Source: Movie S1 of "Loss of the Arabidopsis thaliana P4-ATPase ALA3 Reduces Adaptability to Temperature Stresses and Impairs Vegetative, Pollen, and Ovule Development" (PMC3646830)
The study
The authors examine Arabidopsis thaliana plants with T-DNA insertions in ALA3, a P4-ATPase (lipid flippase) associated with the trans-Golgi network. They compare mutants with wild-type in rosette and root growth, reproduction and pollen tubes, under several growth conditions.

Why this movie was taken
It is the wild-type (Col-0 background) example for the analysis of cytoplasmic streaming in growing pollen tubes; a companion movie shows an ala3 mutant tube. Pollen was placed on a pistil on agarose germination medium at about 23°C, and tubes generally grew for 2–6 h before analysis. Single panel, labelled WT, showing a pollen tube by DIC (transmitted light, 60× objective), with no fluorescent marker. The paper says organelles and large vesicular bodies are visible with DIC and were followed. Images about 0.6 s apart for about 1 min; the movie plays at about 10× speed. No clock is printed. Scale bar 5 µm.

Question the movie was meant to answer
How do the visible organelles and vesicular bodies move inside a wild-type pollen tube, in speed, direction and straightness of path?

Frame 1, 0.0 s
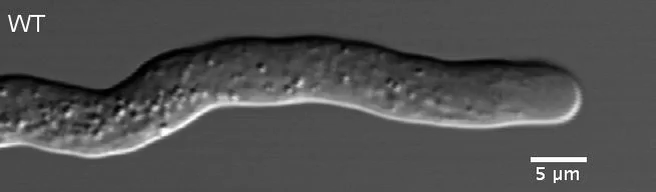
A pollen tube is a single cell that grows only at its apex, carrying the sperm cells toward the ovules. From work in other pollen tubes, myosin XI motors haul organelles along actin cables in the shank, usually tipward along the cortex and back through the core in a reverse fountain. Near the apex the long cables give way to a finer actin fringe that turns large organelles back, while small Golgi-derived secretory vesicles pass through and fuse, adding membrane and wall pectin as turgor stretches the soft tip.

ALA3 is a flippase that moves phospholipids to the cytosolic leaflet of trans-Golgi membranes, which probably helps vesicles form. This wild-type tube sets the normal pattern of organelle traffic against which the mutant can be judged.

The cell looks intact and polarised, as expected of a growing tube. Refractile organelles and vesicular bodies, whose identity DIC cannot settle, fill the shank and crowd most densely in the older, bent part. They thin out toward the apex, leaving a smooth dome about 6–7 µm long, the clear zone, whose secretory vesicles would be too small to resolve here. One frame cannot show whether the organelles are streaming or the tip is advancing.

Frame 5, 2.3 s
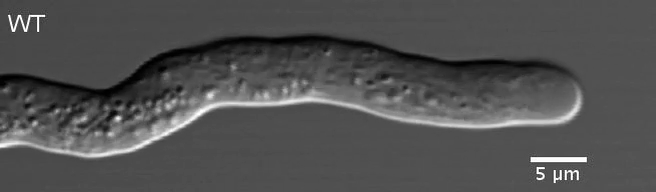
The cytoplasm is streaming, and organelles in different lanes travel in opposite directions. In the mid-shank, a distinct organelle near the tube's central axis moves about 2.6 µm away from the tip, roughly 1 µm/s, along a fairly straight path. A loose group nearer the apex drifts rearward too. Meanwhile, along one flank ahead of the bend, a bright body runs tipward about 2 µm at roughly 1 µm/s, and another against the same wall by the bend creeps tipward at about 0.4 µm/s before becoming hard to follow. Rearward core and tipward cortical movement fit a reverse fountain, probably powered by myosin XI on actin cables, although actin is not visible here. Directed paths and differing speeds argue against diffusion or whole-tube drift.

In the crowded bend, a trackable pair slides back only about 0.3 µm/s, perhaps slowed by neighbours or only intermittently attached to a motor.

Refractile organelles stay out of the clear zone, as expected if they turn back before the apex. Any tip advance is under 0.1 µm, too small to be sure of growth over a few seconds.

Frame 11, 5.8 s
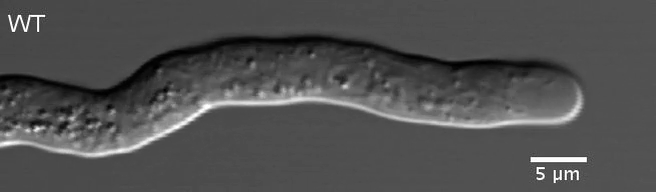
Streaming continues, but individual organelles move unevenly, and one reverses in the mid-shank. The organelle that had run rearward near the central axis stays almost still until about 4.1 s, then travels back toward the tip almost 2 µm at roughly 1.1 µm/s. Reversal is therefore not confined to the region behind the apex; the organelle probably lets go of one actin track and is caught by another of opposite polarity.

At the bend, the crowd that stretched into the adjoining shank separates into two clusters with a sparser gap between them. An organelle at the tipward edge of the bend cluster slides back roughly 0.5 µm between about 4.7 and 5.8 s, while a bright body farther back creeps tipward at about 0.4 µm/s. Closer to the apex, interior organelles keep drifting rearward as their group loosens, yet a small organelle at one flank beside the bend hardly moves. Bulk flow alone would not produce such differences, though some organelles may simply have left the focal plane.

A few small bodies now reach the shoulder of the clear zone, yet the dome stays free of large organelles. The tip has advanced about 0.15 µm since the start while the side walls stay put, a first sign of growth.

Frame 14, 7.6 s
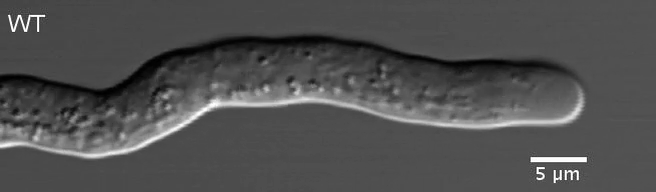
Organelles are leaving the crowd at the bend one after another, while others around them stay put. Two dark bodies travel rearward there in nearly the same straight lane, the leading one covering about 2.4 µm at roughly 1.4 µm/s. The second pulls away from the cluster and follows at a similar speed. Probably they share an actin bundle and bind motors at different moments. The cluster beside the bend hardly moves, so crowding does not slow everything equally.

In the mid-shank, the most conspicuous organelle runs rearward at about 1.6 µm/s, edging from the core toward one flank. On the other side of the axis, the organelle that reversed earlier continues tipward about 1 µm, slowing to roughly 0.6 µm/s, while its neighbour shifts slightly rearward. Opposite movements on either side of the axis again favour individual attachment over bulk flow alone.

A small body comes within about 3.5 µm of the tip along the shoulder, then seems to shift inward and rearward, as expected of turnaround at the actin fringe, though its identity between frames is uncertain. The tip gains another 0.1 µm, in keeping with growth.

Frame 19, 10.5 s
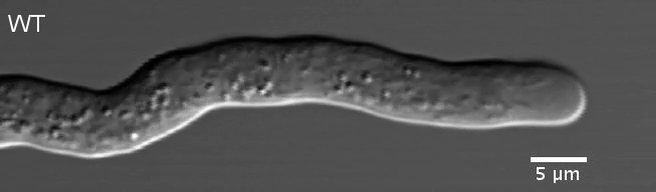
Fast transport now runs both ways in the shank, in bouts. Along one flank, a pair of organelles edges tipward about 0.4 µm between 9.3 and 9.9 s, then covers roughly 1.4 µm in the next 0.6 s, over 2 µm/s, drawing somewhat closer together. Myosin XI engaging an actin bundle probably starts such a run. On the opposite side of the core, the conspicuous dark organelle keeps running rearward, more than 3 µm at about 1.4 µm/s by 9.9 s, and then merges with a cluster. Behind the bend, another body advances about 1.8 µm tipward, starting near 1 µm/s and slowing as it comes alongside the central cluster. Tipward lanes near both flanks fit the reverse fountain, but fast rearward runs can also lie off the axis.

The cluster in the bend loosens into a chain, its leading members creeping tipward while the rear ones stay, so its organelles are not rigidly bound together. The bright body against the wall still creeps at about 0.3 µm/s, yet the organelle that reversed earlier in the mid-shank barely moves, arguing again against uniform bulk flow.

Large organelles remain outside the clear zone, and the tip gains a further 0.15–0.2 µm.

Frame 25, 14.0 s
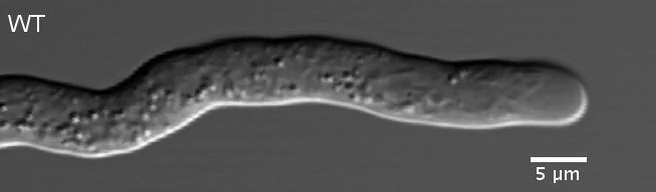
The rear part of the shank shifts toward rearward traffic, while one flank keeps carrying organelles tipward. A lone organelle ahead of the bend travels back about 3.6 µm along a nearly straight path, starting near 1.4 µm/s, slowing to roughly 0.4 µm/s around 12.5 s, then speeding up again. Loosened motor engagement or a brief obstruction could cause such a lull. The cluster beside it follows, stretching into a chain as its members trail back at different speeds. In the mid-shank, another dark organelle leaves a largely stationary group rearward, over 4 µm at about 1.2 µm/s in an almost straight line.

The pair on the opposite flank sustains its tipward run, covering just over 4 µm at about 1.2 µm/s. Its members change orientation on the way, so they are not a rigid unit. The bright body at the wall still creeps tipward at about 0.3 µm/s, probably attached intermittently.

Large organelles stay out of the clear zone. The tip has now advanced about 0.55 µm since the start, so this tube is growing at roughly 2.4 µm/min while it streams.

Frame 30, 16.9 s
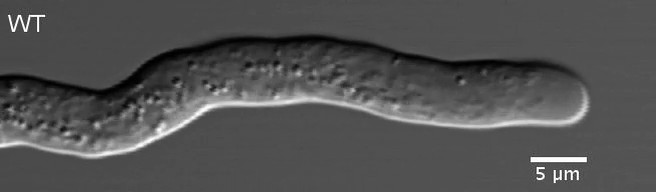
Rearward traffic now dominates from the mid-shank to the bend, but neighbouring lanes run at different speeds. The chain beside the bend streams back at roughly 1–2 µm/s and runs into the crowd there, where its members become hard to tell apart. Just tipward of it, a dark organelle slides back about 2.2 µm at nearly 1 µm/s and slows at the end, while one closer to the flank barely drifts, at about 0.2 µm/s. The mid-shank cluster also spreads rearward into a row along the central axis, probably along shared actin bundles.

The flank pair comes apart. Its conspicuous member advances about 1 µm to 15.1 s, then stalls around 11 µm behind the tip, slipping back 0.2–0.3 µm. Its companion, nearer the wall, runs on almost 2 µm at about 0.7 µm/s, so the two no longer share transport. The stalled one may have lost its motor grip or neared the turnaround region. The bright body at the wall by the bend keeps its slow tipward pace, about 0.4 µm/s.

The clear zone stays free of large organelles as the tip gains another 0.15 µm or so.

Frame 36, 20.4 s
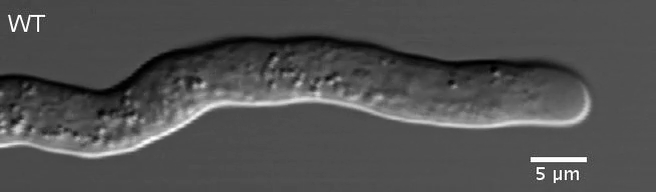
The two former partners behind the apex now move in opposite directions. The conspicuous organelle hardly moves until about 19.8 s, then slips rearward about 0.6 µm, probably the start of its return, while its companion nearer the flank creeps tipward at about 0.3 µm/s and reaches about 8.5 µm from the tip.

Rearward traffic continues in bouts. A dark organelle ahead of the bend accelerates from about 0.8 to 1.5 µm/s or more and joins the crowd, leaving a sparser stretch behind it, while another lags at about 0.4 µm/s. The mid-shank row breaks up as its members run back at different times, as expected if motors engage separately. Along the opposite wall there, a bright body goes tipward about 1.7 µm at 0.7 µm/s, close to where a rearward runner had faded near that flank; the two may be one organelle turning around, but continuity is lost. The bright body at the wall by the bend also speeds up tipward to about 0.7 µm/s before blurring into its neighbours.

The clear zone holds, and the tip gains another 0.2 µm, so growth continues steadily.

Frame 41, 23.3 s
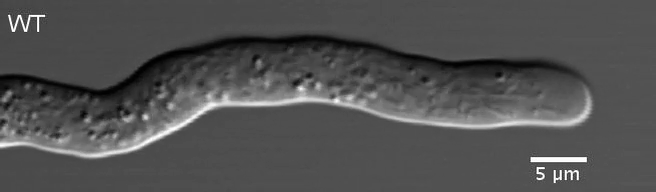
The conspicuous organelle behind the apex has turned back, which supports the return suggested earlier. It runs rearward almost 3 µm in a nearly straight line, at about 1 µm/s until it slows near 23 s. Its former companion nearer the flank creeps forward slightly and stalls a little over 8 µm from the tip, so the two are now engaged with transport separately.

Beside the bend, a cluster in the core slides back about 3 µm, near 1 µm/s, rearranging as it goes. Just beneath it, along the flank, a pair of bright bodies does the opposite, running tipward about 2 µm at a little over 1 µm/s from 21.6 s. Core and flank lanes therefore pass each other in opposite directions there, as a reverse fountain predicts. In the mid-shank, a dark organelle drifts rearward at roughly 0.4 µm/s.

Fine, roughly axial streaks become visible in the cytoplasm behind the clear zone. They could be elongated organelles, ER strands or material aligned along actin bundles, but a slight focus shift may have revealed them. Small bodies reach the base of the clear zone, which still excludes large organelles; the tip gains a further 0.1 µm or so.

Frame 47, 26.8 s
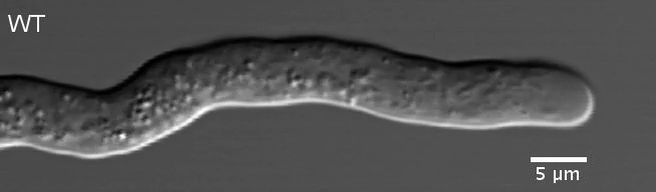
Opposing streams now pass each other within a few micrometres at the bend and leave part of it emptier. One pair heads rearward at about 1 µm/s. A central cluster trails back roughly 1.7 µm, at about 0.5 µm/s, stretching into a chain, while the cluster ahead of it slides back about 1.4 µm and stalls. Beneath them, near the wall, the rear of a short chain moves tipward about 1 µm in about a second, bunching against slower members, and then slows. Separate actin tracks with intermittent motor engagement probably explain this better than one shared flow.

In the mid-shank, several organelles hold their positions while a bright body at the wall advances about 1.5 µm, mostly before 25 s, and then pauses.

At the base of the clear zone, a small dark body in the core, first about 5 µm from the tip, slips rearward at roughly 0.8 µm/s between 23.9 and 25.0 s, while another near the flank creeps tipward at about 0.5 µm/s; this is a small version of the same core-and-flank pattern. The organelle stalled at the flank farther back slips rearward about 0.5 µm, perhaps starting its return. The axial streaks persist, making a momentary focus artefact less likely. The clear zone remains intact as the tip gains another 0.15–0.2 µm.

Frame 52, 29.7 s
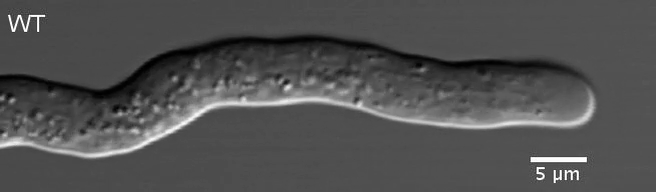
Traffic at the bend remains bidirectional, and the part left emptier begins to refill. The cluster ahead of the bend slides back along its inner side by at least 1 µm, pausing from about 28 to 29 s and then moving roughly 0.7 µm in one step. A dark pair in the core drifts rearward about 1 µm and then slows. The bright body nearer the outer wall creeps tipward at about 0.4 µm/s, while along the inner flank another advances about 2.6 µm in the final 1.2 s, just over 2 µm/s.

In the shank, a body against the wall also sprints tipward, nearly 3 µm from 28.5 s at about 2.4 µm/s, while organelles in the core above it move rearward and the bright wall body farther tipward stays paused. Such sprints are among the fastest movements so far; myosins probably engage these tracks separately and intermittently.

Behind the apex, the small body near the flank continues tipward, reaching about 5 µm from the tip without visibly turning back. The axial streaks become less distinct, so a focus change remains possible. The tip gains another 0.1 µm, in line with continued growth.

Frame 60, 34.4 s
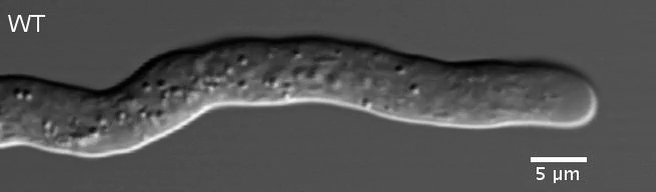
Tipward and rearward traffic continue side by side, and the bend becomes sparser as its organelles regroup. Behind the bend, a pair advances about 1.5 µm along the inner flank, pausing near 32 s and then reaching about 0.5 µm/s. Its spacing holds at roughly 0.8 µm, so the two probably share a track or are linked. The core cluster opposite instead slides back nearly 1 µm after 31.5 s, while dark bodies line up along the outer side.

In the shank, two dark organelles drift rearward separately. The one nearer the flank barely moves until about 32 s, then speeds up to 0.6 µm/s; this fits motors engaging individually. Along the opposite wall, the body that sprinted earlier runs on another 4 µm tipward in a nearly straight line, at about 1.3 µm/s until 32 s and only 0.4 µm/s after, while the long-paused bright body ahead of it stays put until a short step of about 0.5 µm at the end.

The small body near the apex can no longer be followed, so its turnaround is unresolved. Axial streaks sharpen again. The clear zone persists as the tip gains roughly 0.2 µm.

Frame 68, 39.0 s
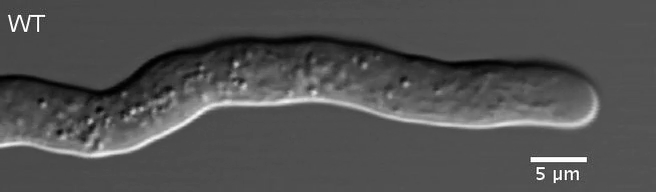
Organelles switch between slow and fast rearward runs, and many regroup into a single file leading into the bend. In the mid-shank, the dark organelle nearer the flank drifts back at about 0.3 µm/s until 37.3 s, then runs at about 1.4 µm/s. Its neighbour stays almost still until the same time, then moves at only about 0.5 µm/s. A shared change in actin tracks or local flow could release both, but individual motor engagement probably sets their different speeds.

Beside the bend, a pair slides rearward along the inner flank, stalls, and appears to split: one member runs on at roughly 1.4 µm/s while the other stays. Organelles behind it line up obliquely across the core, probably along an actin bundle, while those deeper in the bend gather into a tighter clump.

Tipward traffic persists: along the wall, the body that had slowed keeps going about 2.5 µm at roughly 0.5 µm/s, while the one ahead of it, after its short step, fades from view. The pair behind the bend advances until about 37 s, when one member runs ahead and leaves the other behind. The clear zone holds as the tip gains 0.1–0.15 µm.

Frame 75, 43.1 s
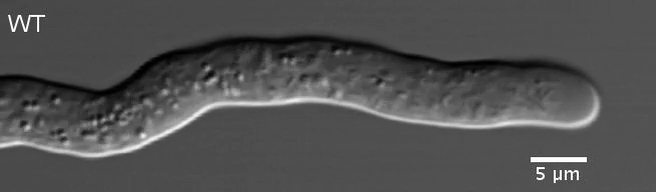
Rearward traffic predominates in the shank, but even organelles along the same wall can move in opposite directions. Two bright bodies there start about 2 µm apart and separate, one creeping tipward and the other rearward, each at about 0.4 µm/s. They probably use different actin tracks. The cortical zone is therefore not purely tipward in this optical section, so the reverse fountain suggested earlier is a tendency rather than a strict division of lanes.

Near the opposite flank, a dark group also travels rearward, about 2.5 µm at 0.6 µm/s. The organelle pair tipward of it moves little until about 41 s, then slides back 1 µm or more, its members closing up until they overlap.

In the bend, the tight clump disperses into a looser chain. A bright body near the outer wall runs tipward about 2 µm from 40.2 s, slowing from roughly 0.9 to 0.4 µm/s, as if motor engagement weakens.

Behind the clear zone, streaks shift from axial to oblique, though focus may contribute. The tip gains only about 0.1 µm in 4 s, a little more than half its earlier pace, so growth has slowed while streaming has not.

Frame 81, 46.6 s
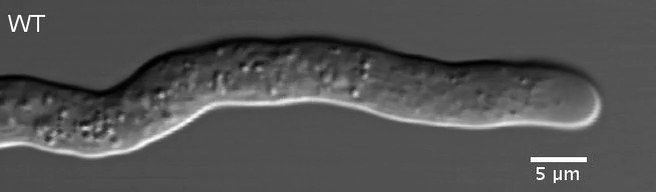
Rearward traffic continues in most of the shank, while organelles beside one another in the bend behave very differently. Two bodies in the oldest visible part run back at about 1.3–1.7 µm/s and leave the field by about 45 s, one slowing near the end. A nearby cluster creeps back only about 1 µm in the whole interval. A body on the inner flank steps tipward almost 1 µm in 0.6 s and then nearly stalls, and one by the outer wall likewise runs about 2 µm tipward by 44.3 s before creeping, as if their motors briefly engaged and then let go.

In the mid-shank, a dark group near one flank travels back about 3.5 µm at a steady 1 µm/s, while dark organelles lined up across the tube nearer the apex drift at only about 0.4 µm/s.

At the base of the clear zone, a dark body becomes visible about 6 µm from the tip and slips rearward at about 0.4 µm/s, probably after turnaround. A small body appears deeper, nearly 4 µm from the tip, so exclusion looks size-dependent rather than absolute. The tip gains about 0.1 µm, still at the slower pace.

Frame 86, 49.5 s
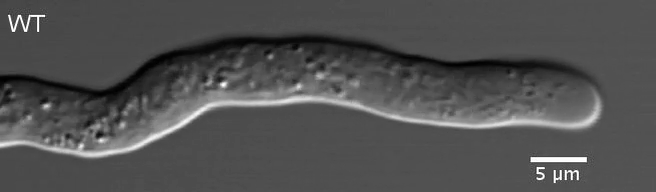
The bend now shows opposing transport clearly, with organelles changing speed independently within a few micrometres. A bright body in the core runs rearward at about 1–1.5 µm/s, nearly pauses from 47.8 to 48.9 s, then covers over 1 µm in the last 0.6 s. It slips past a neighbour that hardly moves until a small rearward shift at the end. Against the outer wall, another body does the reverse, accelerating tipward over about 2.5 µm as its cluster opens into a row. Such stop-and-go runs probably reflect myosins gripping and releasing separate actin bundles. Other organelles beside it align obliquely, perhaps along one bundle.

In the mid-shank, the row lying across the tube speeds up from its earlier drift to roughly 1 µm/s rearward and then disperses, so its members were not bound together.

Several small dark bodies gather about 4–6 µm from the tip, with one perhaps deeper, suggesting a shifting rather than fixed boundary to the clear zone. No further tip advance can be resolved over this interval.

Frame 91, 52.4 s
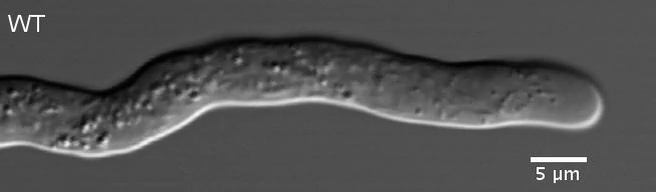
Organelles run rearward through the core of the shank while others nearby stall or move tipward. A dark group covers about 3 µm toward the bend at roughly 1 µm/s, and the clump ahead of it slides back about 2.5 µm. Just tipward of both, a lone dark organelle near the flank, left behind by the row that came back with it, drifts rearward until about 50 s and then reverses, creeping about 1 µm toward the apex at 0.4–0.5 µm/s. This is a second clear reversal well away from the tip, probably a switch from one actin track to another.

In the bend, the bright core body seen earlier appears to resolve into two: one part continues rearward at roughly 0.5 µm/s while the other stalls, so it was probably two overlapping organelles rather than one dividing. Below them, organelles draw into an oblique file reaching the outer wall by 51.8 s, then loosen. An actin bundle crossing from core to cortex could align them, though crowding could contribute.

Small bodies linger about 4–7 µm from the tip, where curved streaks briefly become visible, perhaps following turnaround paths or revealed by focus. The clear zone persists as the tip gains a little over 0.1 µm.

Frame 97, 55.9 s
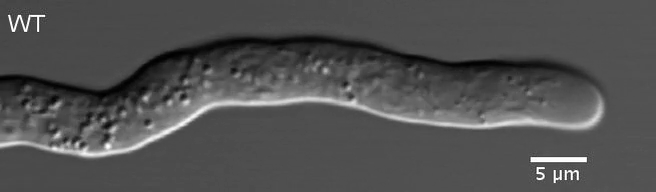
Rearward transport persists in the mid-shank, where a dark group runs back nearly 4 µm at about 1.1 µm/s along a nearly straight path; the organelle ahead moves at only about 0.8 µm/s, so the gap between them narrows. The lone dark organelle near the flank, just tipward, creeps about 0.5 µm further toward the apex by 53.6 s and then stays still, again favouring individual motor attachment over bulk flow.

In the bend, an organelle along the inner flank advances tipward at roughly 0.7 µm/s until 54.2 s, then stalls beside others, while a neighbour behind it creeps forward at about 0.5 µm/s. Opposite them, a tight clump opens after 54.8 s into a row against the outer wall and an oblique file reaching the core. Its organelles probably settle onto diverging actin bundles, though crowding could also shape them.

Near the apex, a small dark body lingers about 5.5 µm from the tip until 54.2 s, then moves off rearward through the core at nearly 1 µm/s, as expected of turnaround at the base of the clear zone. Other small bodies stay 5–6 µm from the tip, and the dome remains clear. The tip gains another 0.1 µm, about 2 µm in all, so slow growth accompanies active streaming.

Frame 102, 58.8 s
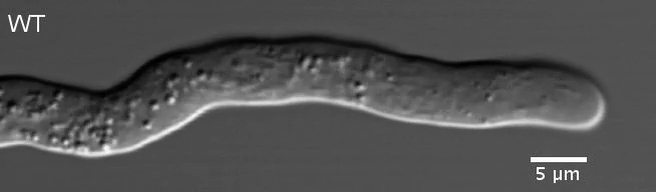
The bend keeps the pattern it has shown throughout: organelles a few micrometres apart run, pause or reverse independently. On the inner flank, a bright body races tipward 2–2.5 µm at about 1.4 µm/s, slows after 57.7 s and stalls, while one just beneath it hardly moves. Along the outer wall, another body goes rearward about 1.8 µm at a fairly steady 0.6 µm/s, and the core crowd spreads back, partly closing the gap to it. With tipward runs on the inner flank and rearward ones at the wall, separate actin tracks probably matter more than simple core-versus-cortex lanes.

In the mid-shank, the lone dark organelle near the flank resumes creeping tipward at about 0.3 µm/s, while the cluster opposite drifts rearward and becomes more oblique. An organelle just ahead of the bend stays put.

The small body that left the base of the clear zone keeps running back through the core, from about 7 to 10.5 µm behind the tip at roughly 1.2 µm/s, so its turnaround leads into a sustained return. Fine streaks sharpen behind the clear zone, perhaps partly through focus, and large organelles remain excluded from the dome. The tip gains about 0.1 µm.

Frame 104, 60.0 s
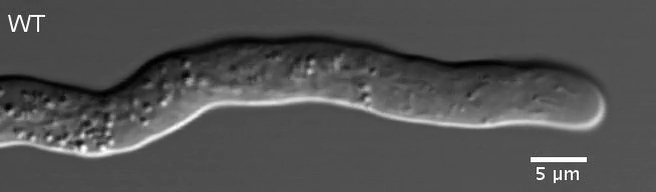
Opposing transport lasts to the end of the sequence. In the shank, just tipward of a pair near the flank, a dark organelle runs rearward about 1.5 µm at 1.3 µm/s along a nearly straight path, while the pair, within a few micrometres of it, keeps creeping tipward at about 0.3 µm/s. Separate actin tracks with individual motor engagement probably explain this better than one shared flow.

Ahead of the bend, one organelle slides back at about 1 µm/s past a neighbour that barely moves. Inside the bend, two stalled bodies on the inner flank part, one moving rearward about 0.3 µm and the other tipward by a similar distance before fading, so they were not firmly linked. The file along the outer wall drifts rearward at only 0.2–0.5 µm/s.

Nearer the apex, the body returning from the clear zone runs on from about 10.5 to 12 µm behind the tip at about 1.3 µm/s. A smaller one near 6 µm also appears to slip rearward, probably after turnaround. The clear zone persists, and any tip advance in 1.2 s is too small to separate from noise.

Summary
This wild-type pollen tube combines slow growth at its apex with much faster organelle traffic in both directions. From 0 to 60 s the tip advances about 2.2 µm, with roughly 0.5 µm gained by 14.0 s and 1.2 µm by 29.7 s. Growth slows from about 2.7 µm/min in the first half to 1.8 in the second, and points roughly 15° off the axis of the youngest shank, so the tube is turning gently. The bend and side walls stay in place, so this is tip growth and not drift of the whole tube.

Organelles stream from the first seconds, running, pausing and restarting independently. One pair runs tipward along a flank for about 7 µm from 8.7 to 15.1 s and then separates: one member stalls and has turned back by 23.3 s, while the other goes on to about 8.5 µm from the tip. A small body leaves the base of the clear zone at about 54.5 s and returns 6 µm through the core by 60.0 s. Organelles also reverse in mid-shank (4.1–5.8 s, 50.1–52.4 s). Rearward traffic often dominates the shank (14–23 s, 39–56 s), and clusters at the bend repeatedly gather and disperse. Large organelles stay out of the apical dome, though small bodies enter its base.

Known work in other pollen tubes attributes such traffic to myosin XI on actin cables, with turnaround near an apical actin fringe. In Arabidopsis pollen tubes, actin and myosin inhibitors and loss of two myosin XI genes slow lipid droplets [PMC10346980]. Neither actin nor myosin is visible here.

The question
The movie answers this partly. Sustained runs reach about 1–1.5 µm/s and brief sprints just over 2 µm/s (9.9–10.5, 28.5–29.7 s), while other organelles creep at 0.2–0.5 µm/s or stall. For comparison, Golgi, mitochondria and peroxisomes in Nicotiana benthamiana move at mean speeds of 0.6–1.5 µm/s [PMC4591342]. Movement goes both ways: rearward runs are common in the core and tipward runs along the flanks, but the 43.1 and 58.8 s intervals break that division. Single-direction runs are nearly straight: net distance is 95–99% of path length over 3–5 µm (10.5–14.0, 19.8–23.3, 29.1–35.0, 52.4–55.9 s), with uneven speed. Turnaround behind the apex is clearest at 20.4–23.3 s and 54.2–60.0 s.

One focal plane, crowding at the bend and lost identities prevent complete tracks. This is one tube with a few hand-picked tracks, so it cannot give a wild-type average or show what the mutant changes.

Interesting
1. Neighbouring organelles often move at different speeds or in opposite directions, even along one wall (43.1 s), and some reverse far from the apex (4.1–5.8 s, 50.1–52.4 s). Separate actin tracks of mixed polarity and individual motor engagement could explain this. The behaviour is clear but the cause is a guess. Imaging labelled actin with one organelle type, then repeating in myosin XI mutants, would test it.

2. Small bodies come within about 4 µm of the tip (46.6 s), and small elongated ones lie about 3.5–6 µm behind it at 60.0 s, while larger organelles stay back. The apical boundary may filter by size and shift with time. I am moderately sure, since focus may contribute. Fast three-dimensional imaging with mitochondrial, ER, vesicle and actin-fringe markers could decide.

3. Organelles repeatedly gather into clusters or files at the bend and then disperse (39.0, 43.1, 52.4 s). Curvature could make actin bundles converge or cross, but crowding is an alternative. The regrouping is clear; a role for the bend is uncertain. Comparing actin and tracks in straight tubes and tubes bent in microchannels would test it.

